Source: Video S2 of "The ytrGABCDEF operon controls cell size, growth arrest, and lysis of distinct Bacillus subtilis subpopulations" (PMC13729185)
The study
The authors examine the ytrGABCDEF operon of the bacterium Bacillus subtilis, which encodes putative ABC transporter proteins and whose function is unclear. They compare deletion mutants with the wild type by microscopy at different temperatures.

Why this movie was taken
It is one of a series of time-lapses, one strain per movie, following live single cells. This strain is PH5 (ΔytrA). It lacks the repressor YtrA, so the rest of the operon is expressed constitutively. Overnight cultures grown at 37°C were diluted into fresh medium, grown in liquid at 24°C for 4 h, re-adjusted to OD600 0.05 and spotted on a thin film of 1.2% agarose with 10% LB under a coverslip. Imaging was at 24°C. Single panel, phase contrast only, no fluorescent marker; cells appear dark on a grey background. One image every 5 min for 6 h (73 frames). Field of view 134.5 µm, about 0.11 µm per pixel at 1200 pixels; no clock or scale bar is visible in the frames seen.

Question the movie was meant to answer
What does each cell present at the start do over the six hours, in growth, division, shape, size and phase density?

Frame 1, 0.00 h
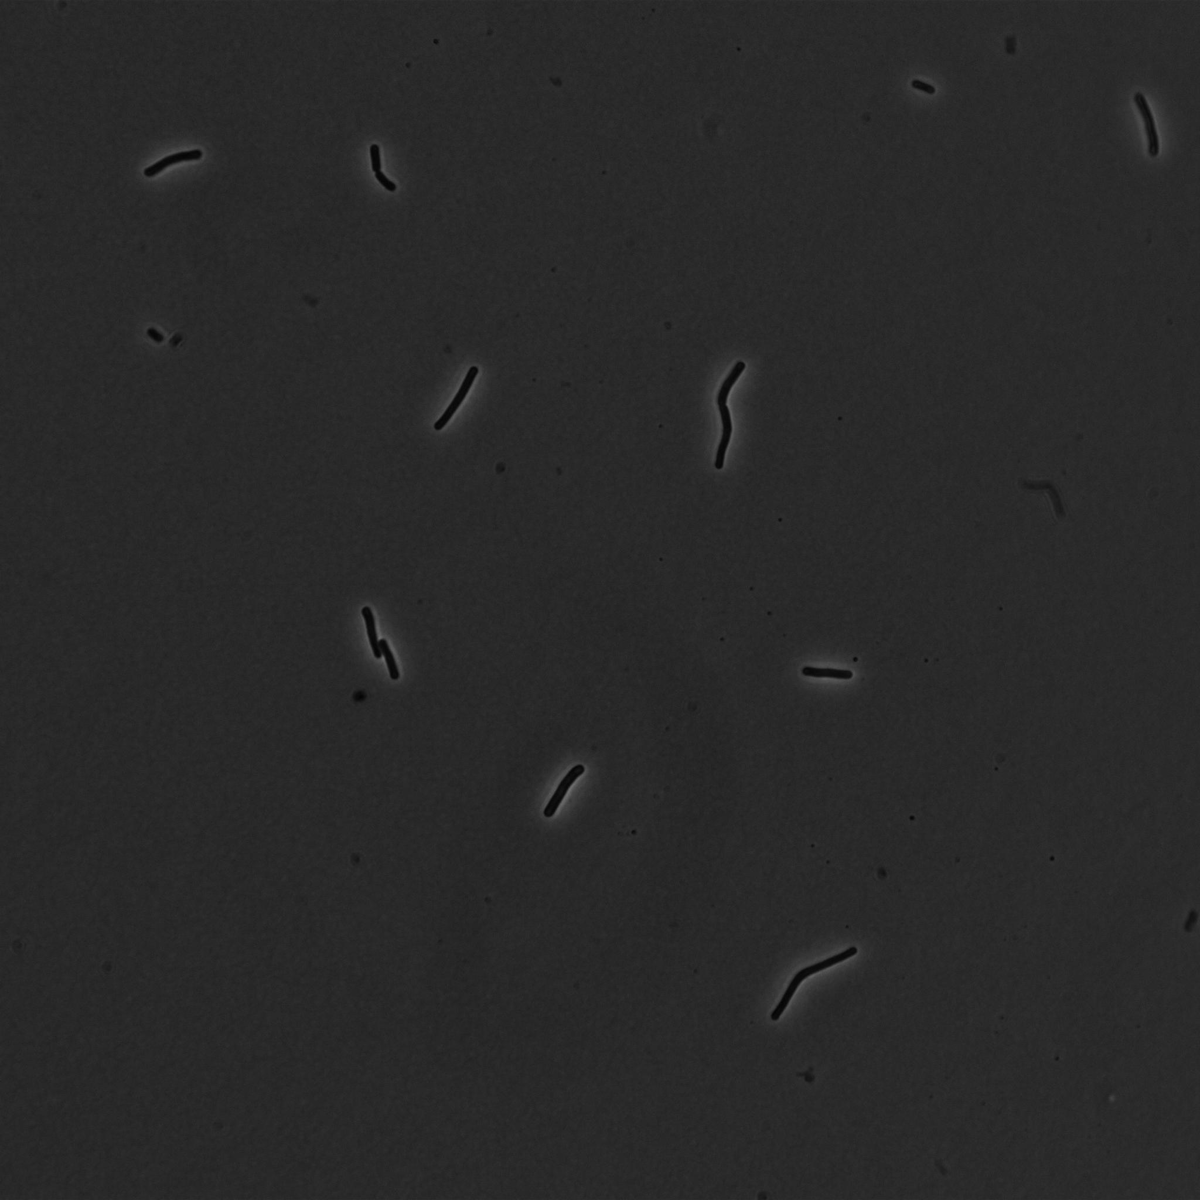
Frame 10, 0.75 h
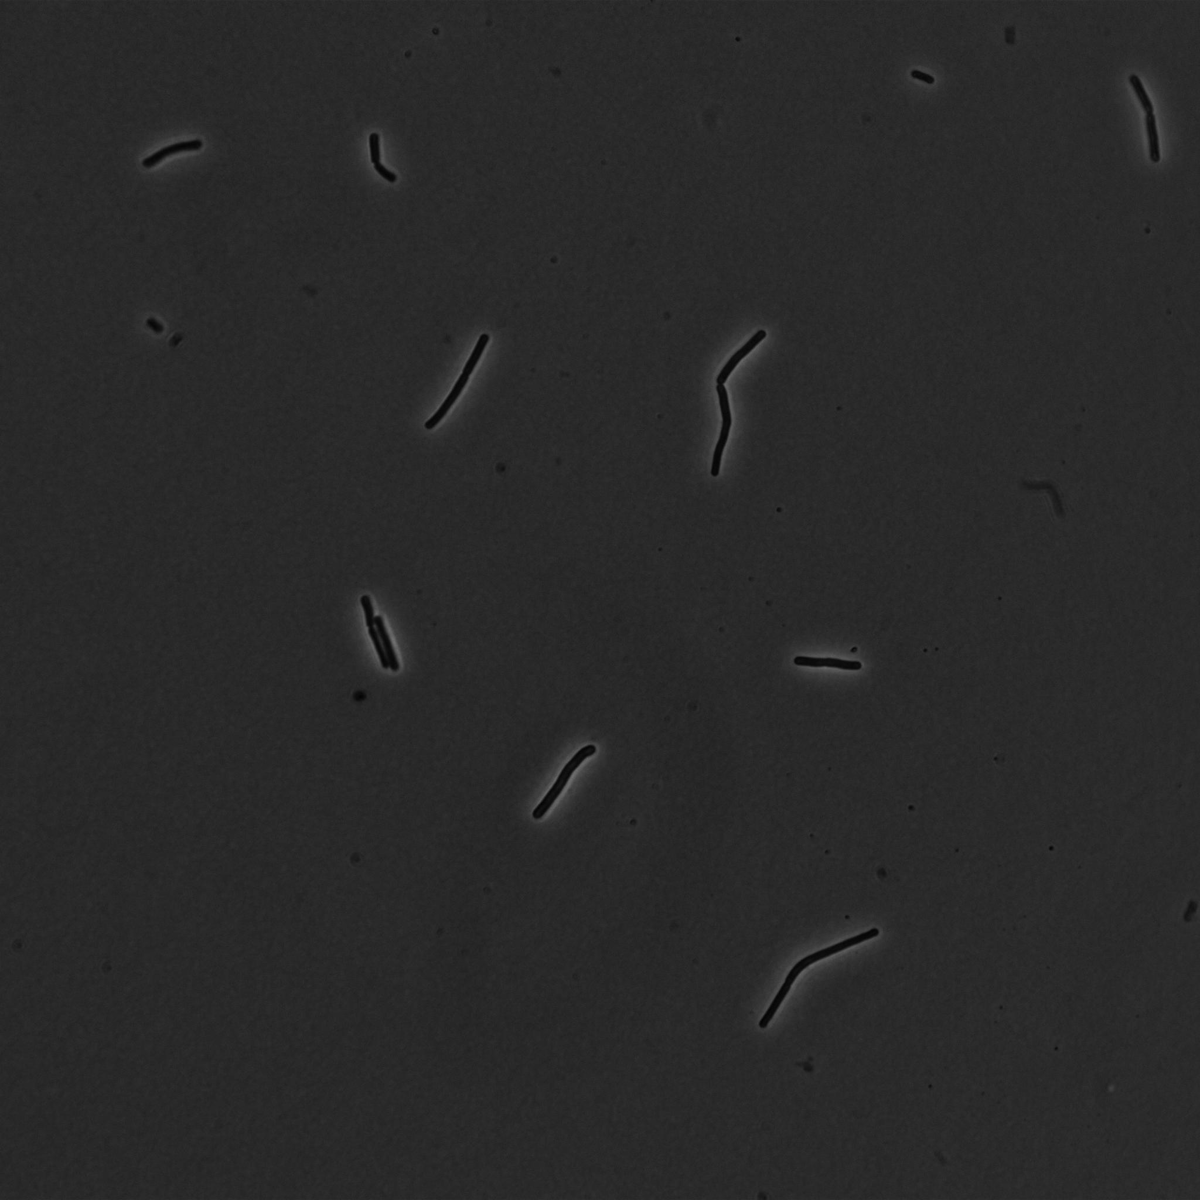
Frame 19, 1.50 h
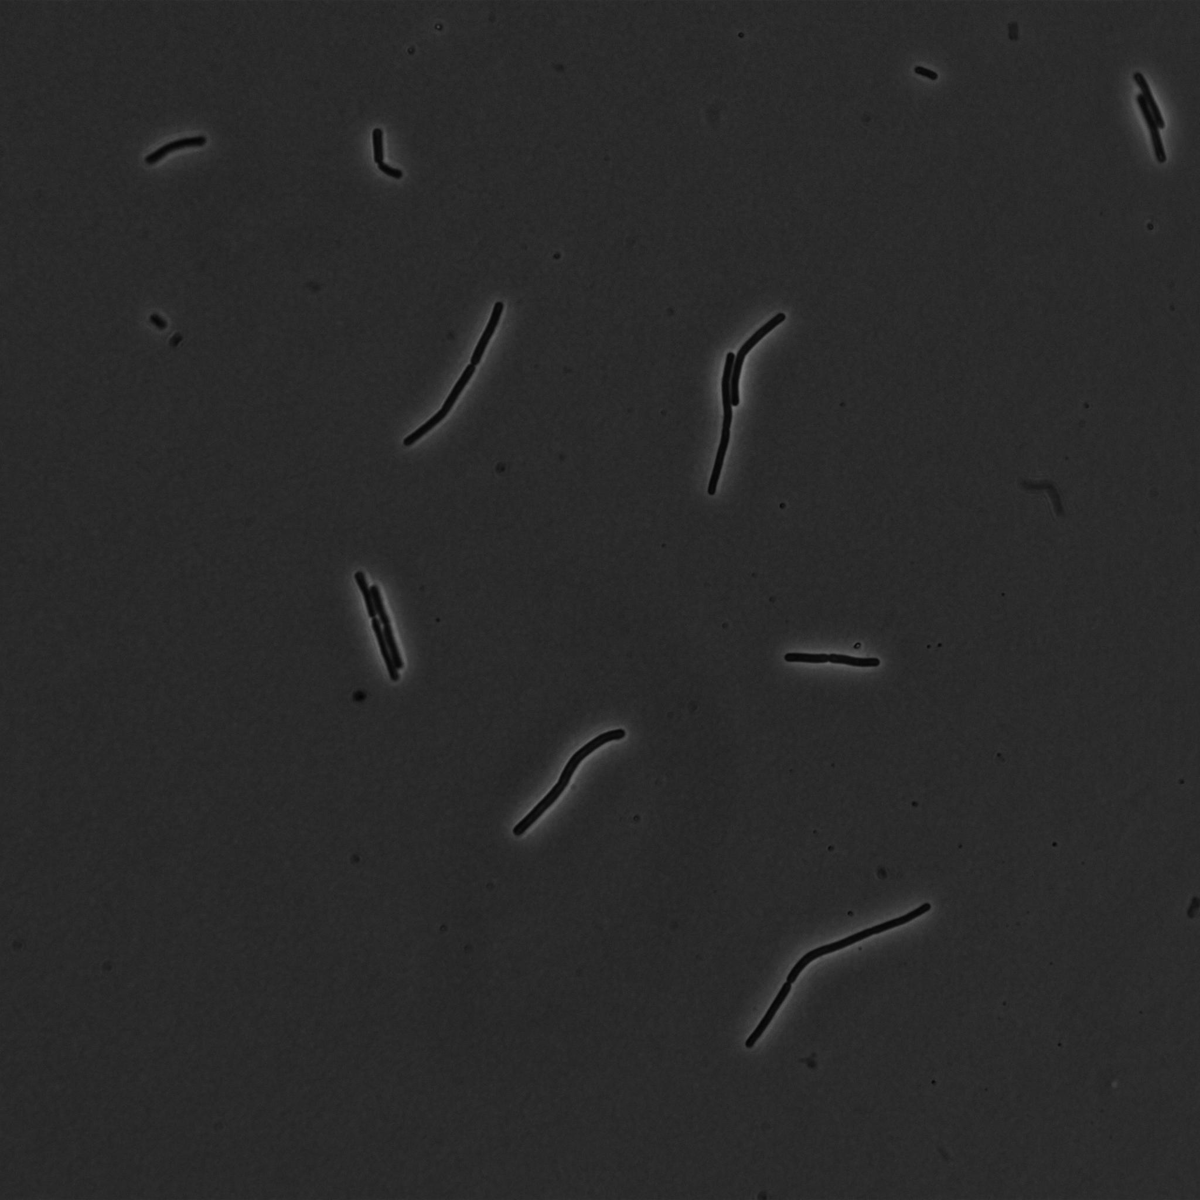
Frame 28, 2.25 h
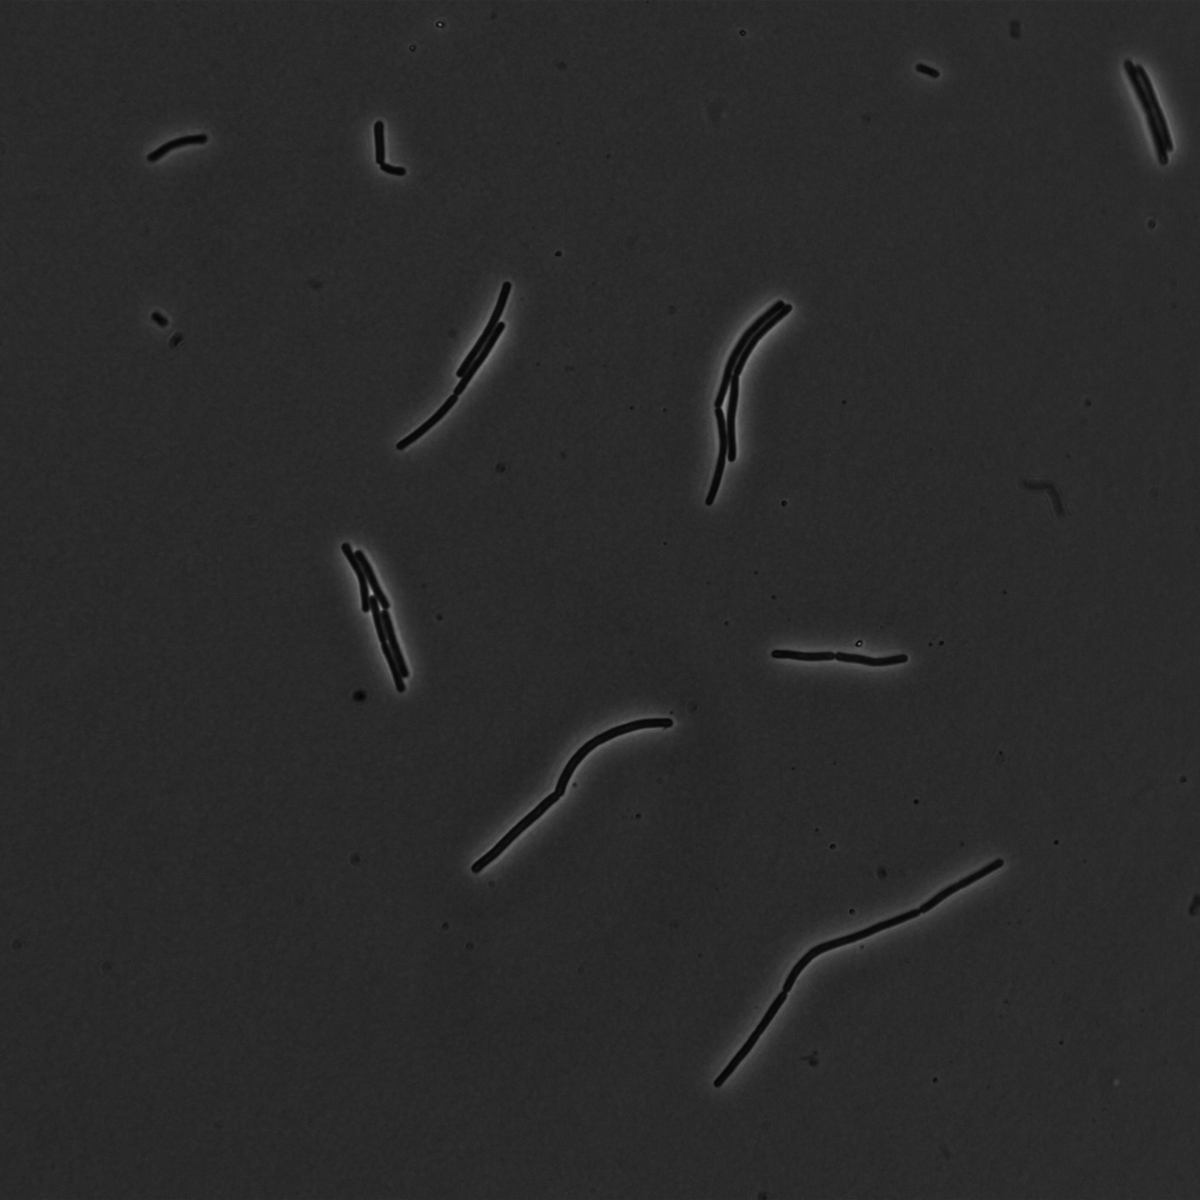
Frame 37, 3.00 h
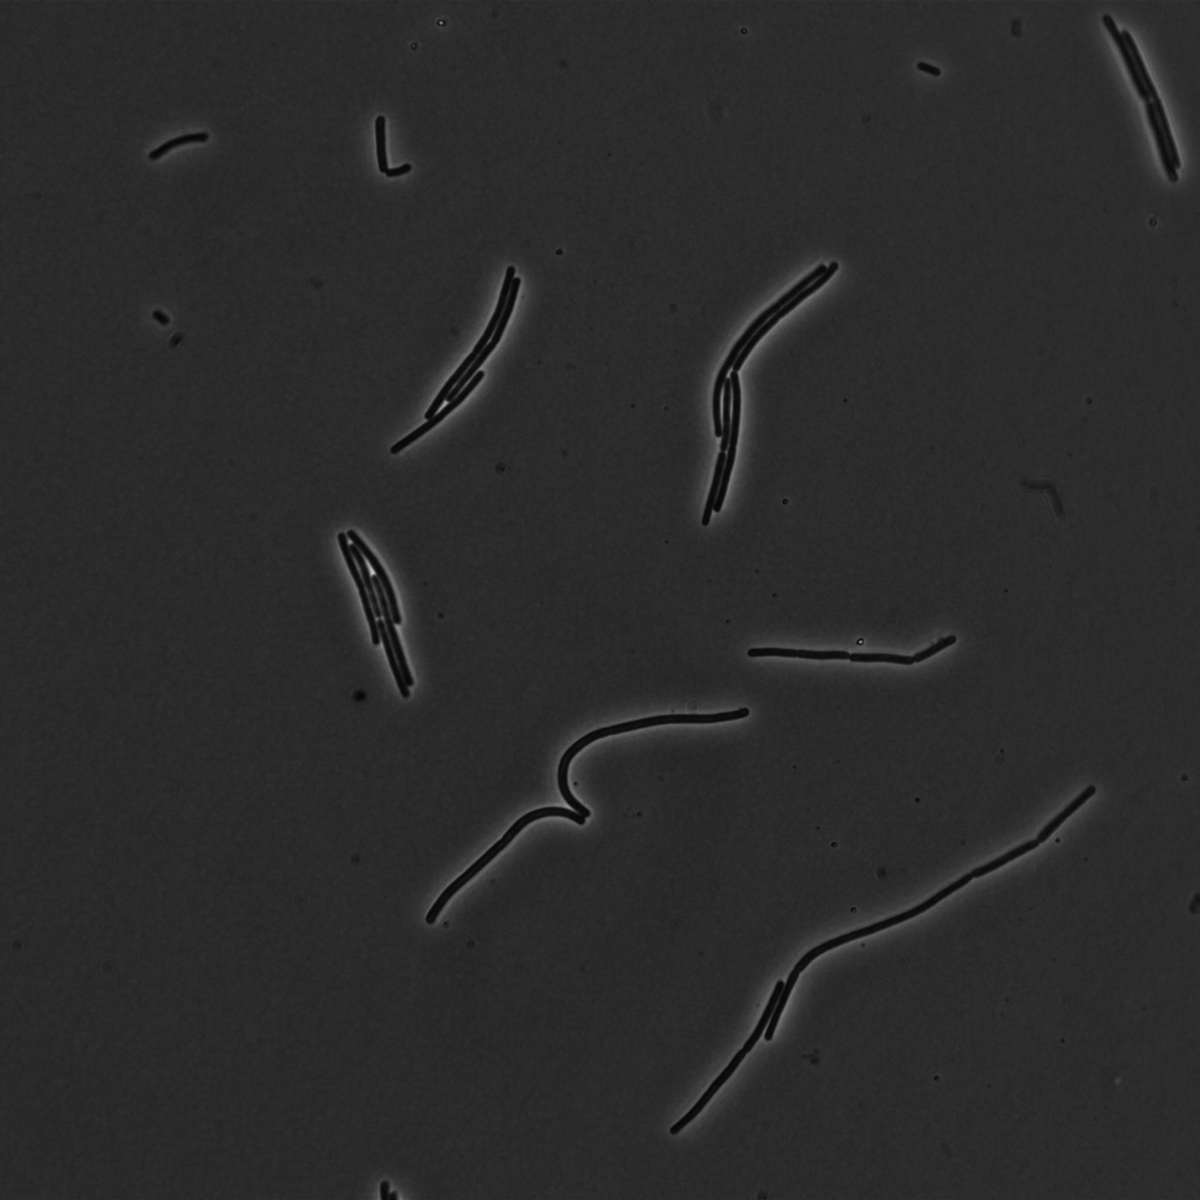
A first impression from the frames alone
Joined sisters take opposite fates: one resumes growth after a lag, the other stays dark and inert. Frames: the two cells start at similar lengths (each under 3 µm). One lengthens slowly until about 2.25 h, then grows steadily to a thin lineage of about 28 µm. Its sister stays dark and short for six hours and ends up beside the middle of that lineage. Sisters share medium, agarose and history, so a purely local nutrient or pad effect is unlikely. Inference: unequal inheritance, damage at division, or stochastic entry into a non-growing state. An association with constitutive ytr expression is possible because non-growing short cells are reported in ytr-overexpressing strains, but one doublet cannot show it.

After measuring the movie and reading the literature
One joined cell grows, its partner stays arrested
In one joined pair of Bacillus cells lacking the YtrA repressor, the longer cell slowly speeds up to normal growth while its shorter, thinner partner stays intact but does not grow for six hours, which looks like the non-growing "small cells" the source paper already describes.

One joined pair in the ΔytrA movie, 1 of 1 with opposite fates followed there, was checked. Three tests that the interpretation needs cannot be run: the birth of the pair was not filmed, no viability or cell-wall stain was applied, and there is no revival experiment. So sisterhood, dormancy versus death, and cause stay untested.

What is seen is clear. The upper cell elongates from 3.2 to 5.9 µm in 2.75 h and its lineage reaches 29.7 µm by 6 h, while the lower stays near 2.5 µm. The lower body is a dark rod that moves with its partner, folds back between frames 43 and 44, and ends beside the filament. A nearby rod that turns pale within one interval shows that lysis would have been visible.

Two details of the first reading change. The inert cell was already shorter and thinner at the start. The survivor did not wait; it grew at 0.15, 0.22 and 0.33/h in successive windows and later about 0.5/h. Seven neighbours grew at 0.29 to 0.56/h in hour 1, so it started slow, though one neighbour was slow too.

The paper says that small cells come from growing siblings and do not grow. Fig. S11E shows an inert cell folding against a growing sibling, and Fig. S11F-G show stable ΔytrA small cells. The doublet therefore looks like an instance of the authors' own result. The match is not perfect. At 2.46 µm the cell sits at the length cutoff, its density drops slightly late, and one other non-growing ΔytrA rod in the field does lose density.

Elsewhere, one discordant pair each was found in ΔytrGABCDEF and ΔytrAE, none among about 20 starting objects in wild type, and none clear in ΔytrAB or ΔytrABE. The whole-operon case speaks against a requirement for constitutive ytr expression. One field per strain gives no frequencies. Competence arrest is unlikely because ΔytrA loses competence.

The only point not found in the paper is the slow start of the surviving partner, which might mean a shared impairment from which one cell escapes. With one pair this is a suggestion. Many filmed births in ΔytrA and wild type, with propidium iodide and a membrane-potential dye, would decide it.

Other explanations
These overlap and do not sum to 1.
1. Dead or irreversibly injured cell that keeps its contents (about 0.3; also compatible with the small-cell reading). For: no growth in 6 h, slight late density loss. Against: shape and density largely kept. Needs propidium iodide.
2. Ordinary variability of recovery after dilution and cold shift, unrelated to ytr (about 0.25). For: a discordant pair in ΔytrGABCDEF and the paper's slight small-cell shift in that strain. Against: 0 in the wild-type field, which is one field.
3. Chance contact of unrelated cells (about 0.1). Against: end-to-end hinge kept for 3.5 h while moving.
4. Competence growth arrest (below 0.03). Against: ΔytrA loses competence.
5. Local pad or nutrient effect (about 0.03). Against: the touching partner grows and reaches the neighbours' rate.
6. Debris, focus or display artefact (below 0.02). Against: rod shape, halo, joint movement, no anomalous frames.

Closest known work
Nearest, opened: PMC13729185 (source). Same: a non-growing small cell derived from a growing sibling; no lysis of ΔytrA small cells. Differs: its sibling example is ΔytrGABCDEF over 45 min, and the sibling's growth rate is not followed. Left as new: only a ΔytrA example over 6 h and the slow start of the surviving partner, n = 1.
PMC13729164 (companion YtrG paper, passages opened): restates non-growing small cells and speculates that they may resume growth; no sister-pair data in the passages read.
PMC8060467 (passages opened): ΔytrA loses competence; used against K-state arrest.
Search abstracts only, not opened: PMC4822139 (E. coli cells differ in when they resume growth), PMC11578582 and PMC12802146 (unequal E. coli daughters), PMC12772383 (ytr operon and antibiotic stress).

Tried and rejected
Splitting the joined pair by threshold or by brightest point failed; those early rates were discarded and the kink split in a fixed window used. A check stopped with an error before its late fit and before the pale-rod density series, so late lengths come from a check and the rod is judged by eye. Nearest-object tracking mismatches moving or merging objects and was used only for clear cases. A candidate pair in ΔytrGABCDEF proved to be two growing cells. A ΔytrABE candidate was a slow grower beside debris.

